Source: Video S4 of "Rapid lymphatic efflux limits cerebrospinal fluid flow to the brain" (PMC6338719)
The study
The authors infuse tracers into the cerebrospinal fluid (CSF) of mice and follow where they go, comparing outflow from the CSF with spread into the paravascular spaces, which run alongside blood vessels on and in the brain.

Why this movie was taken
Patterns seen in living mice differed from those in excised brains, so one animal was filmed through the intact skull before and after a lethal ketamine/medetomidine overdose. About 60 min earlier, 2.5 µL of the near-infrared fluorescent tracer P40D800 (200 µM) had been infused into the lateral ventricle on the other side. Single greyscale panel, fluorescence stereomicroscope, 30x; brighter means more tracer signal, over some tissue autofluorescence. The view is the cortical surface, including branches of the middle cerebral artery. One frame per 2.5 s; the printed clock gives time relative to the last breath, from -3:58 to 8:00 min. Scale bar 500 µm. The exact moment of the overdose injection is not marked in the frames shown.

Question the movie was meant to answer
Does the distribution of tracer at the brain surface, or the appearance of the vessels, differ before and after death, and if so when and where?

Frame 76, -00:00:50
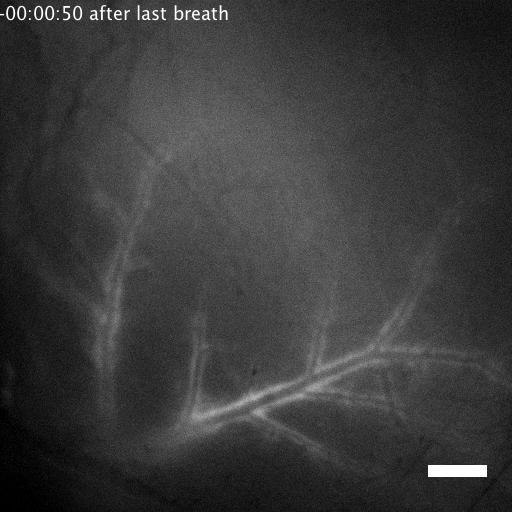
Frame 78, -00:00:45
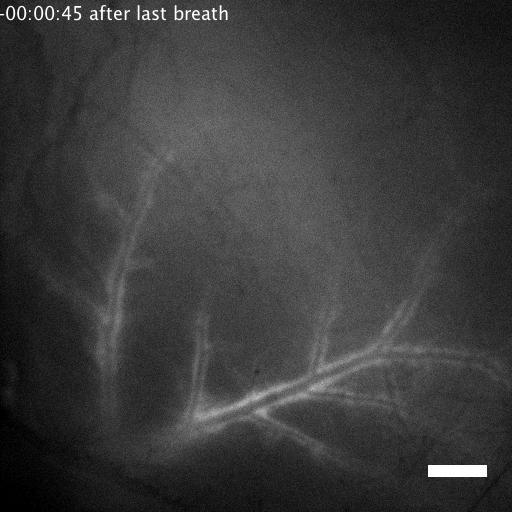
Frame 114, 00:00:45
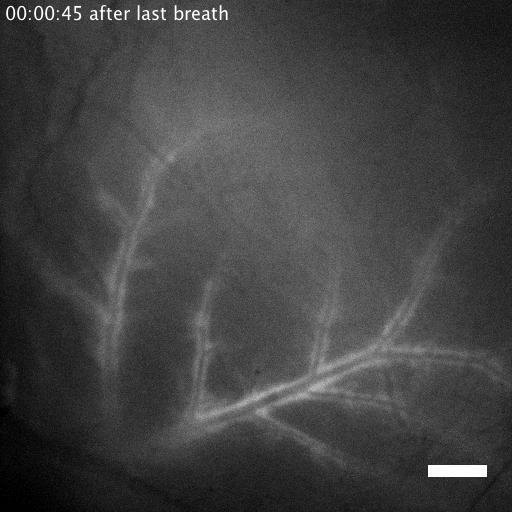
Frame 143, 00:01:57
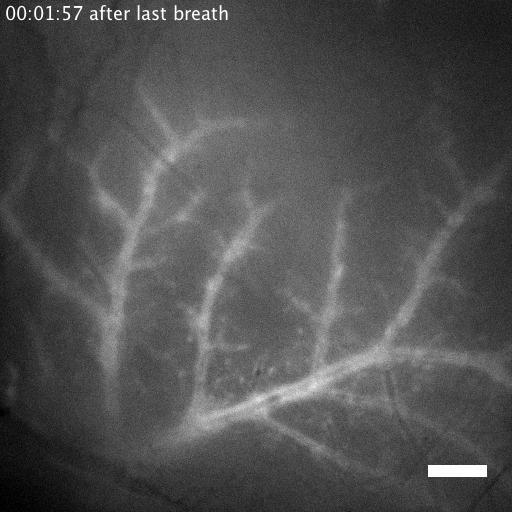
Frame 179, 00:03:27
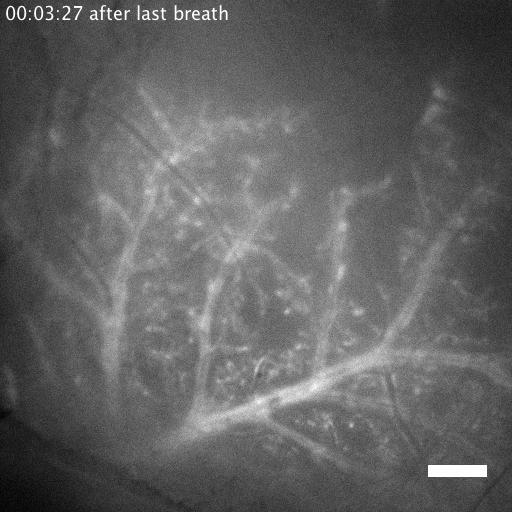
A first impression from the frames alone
Arteries narrow and tracer fills their sleeves as one travelling wave about a minute after the last breath. The frames show paired borders around dark lumens at 0:47 turning into solid bright cords, first in the trunk by 1:07, then the small branch, then the middle branch and neighbouring tree by 1:30-1:50. Tracer reaches new side twigs at the same time. The notes give 40-95 µm/s, far above diffusion. Inference: constriction frees space that CSF fills, so much of the strong para-arterial pattern may form after death. A uniform loss of arterial pressure would be expected to narrow all trees nearly together, so the ordered delay is the unusual part. Tracer glare over the lumen could exaggerate narrowing.

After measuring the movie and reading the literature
Arteries narrow behind a wave after death
In one mouse, about a minute after the last breath, brain-surface arteries narrowed one after another and cerebrospinal fluid tracer filled the spaces around most of them, as the source paper reports; a faint dark band seen moving through the tissue just ahead suggests, but does not prove, the electrical wave of a dying brain.

What cannot be tested comes first. The movie has one channel, one animal and no record of electrical activity, blood pressure or plasma. The cause of the narrowing is therefore inferred.

What is seen is clear. For 50 s after the last breath sleeve spacing is steady. Then it falls in 19 of 20 segments; the exception is an unstable fit. In a finer scan, 88 of 147 stations met criteria that themselves required a drop, with steps of 11-39 µm. The dark core thins in consecutive frames, so glare alone is a poor explanation. Tracer rises in 16 of 20 segments; four narrow without clear gain, so solid cords do not always mean filling.

The change travels. Centreline filling starts in the trunk at about 60 s and reaches far branches and the neighbouring tree by 82-93 s. It is not strictly base-to-tip in every tree: parts of the neighbouring tree and small branch change out of order. No view jump or duplicate frame falls in this interval.

Arterial timing cannot tell a tissue wave from conduction along vessels: rms is 2.70 against 2.96 s. A second signal is more telling. A band of darkening crosses tissue at about 46-51 µm/s, near 3 mm/min, passes beyond the arterial tips, and is nearly absent beforehand. Its steepest darkening precedes narrowing t50 by 9-17 s in group medians, at 36 stations, though this lag is biased upward. The band is absent in three of seven test areas, strongest over deep tracer glow, and slower than the arteries' own circular fit (48 against 82-85 µm/s), so one uniform circular front does not fit everything.

Speed and onset match spreading depolarization, 2-9 mm/min starting 1-5 min after energy failure, and travelling scattering changes are known in rats after cardiac arrest. I put a terminal spreading depolarization at about 65%. Pressure loss probably contributes, and a slow passive collapse is not excluded.

The finding itself is in the source paper: wave, vasoconstriction and later tracer advance are in its text and Fig. 5, and the warning about ex vivo overestimates is in its discussion. The legend says pressure wave. A review already likens stroke-related influx to this post-mortem intake. What remains apparently undescribed is the dark band and its speed, in one animal. No other opened movie can test repetition.

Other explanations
1. Passive collapse as arterial pressure falls, or a pressure wave (the paper's legend): about 15%. For: pressure is lost at death, and was not measured. Against: pressure waves travel metres per second (established knowledge) while this takes about 30 s over 1.5-2 mm; it does not readily explain tissue darkening. A slow segment-by-segment collapse is not excluded.
2. Constriction conducted along arteries with no tissue wave: about 12%. For: path fit is nearly as good as a circular front in the main tree (rms 2.96 v 2.70 s), and the circular front mispredicts the far neighbouring tree by up to 8.4 s. Against: dark band in tissue.
3. Blood-volume or vessel-calibre change in the tissue as the source of the dark band, with or without depolarization: not separable in one channel; about 5% as a full alternative.
4. Tracer flow along sleeves with unchanged lumen: about 2%. Against: inward wall movement in 19 of 20 segments, and 4 of 20 with no clear tracer gain. A labelled lumen is missing.
5. Focus, drift or display artefact: about 1%. Against: local travelling steps, same speed on raw frames.

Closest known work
Nearest opened: PMC6338719, the source: same movie, wave, vasoconstriction and tracer advance. Left as new: numbers, the dark band, and the depolarization reading. PMC11163777 (passages opened): describes Mestre 2020, where depolarization in stroke is proposed to constrict vessels and draw CSF into sleeves, and says this may be analogous to post-mortem intake in Weed and Ma 2019; so the conceptual link is already partly in print. PMC10390554 (passages opened): model of depolarization-driven constriction and sleeve flow. PMC12175363 (passages opened): review of the same link in stroke. PMC5742642 (passages opened): travelling scattering change during cardiac arrest in rats, no CSF tracer. PMC8815211 (passages opened): groups post-mortem influx reports. PMC8884062 (passages opened): speed and onset of depolarization. Not readable: Mestre 2020 (PMC7375109); the id tried for Du 2022 on anoxic CSF oedema (title seen), which may already report depolarization and CSF influx after cardiac arrest.

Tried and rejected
Arterial timing to separate tissue wave from vessel-path conduction: inconclusive. Single circular front for both arteries and band: rejected, as speeds differ (82-85 v 48 µm/s) and the band's fitted origin time of 29 s precedes the first visible change. Trunk-base centreline fits failed; 59 of 147 stations failed or did not meet criteria. The dark-band detector also gave unexplained hits in S7 (0.8% of pixels, spread from about 90 s on) and in living S2 (0.4%, mostly in one time bin); neither was followed up. One of six columns (x 450) had too few points. Mestre 2020 and Du 2022 were not readable.

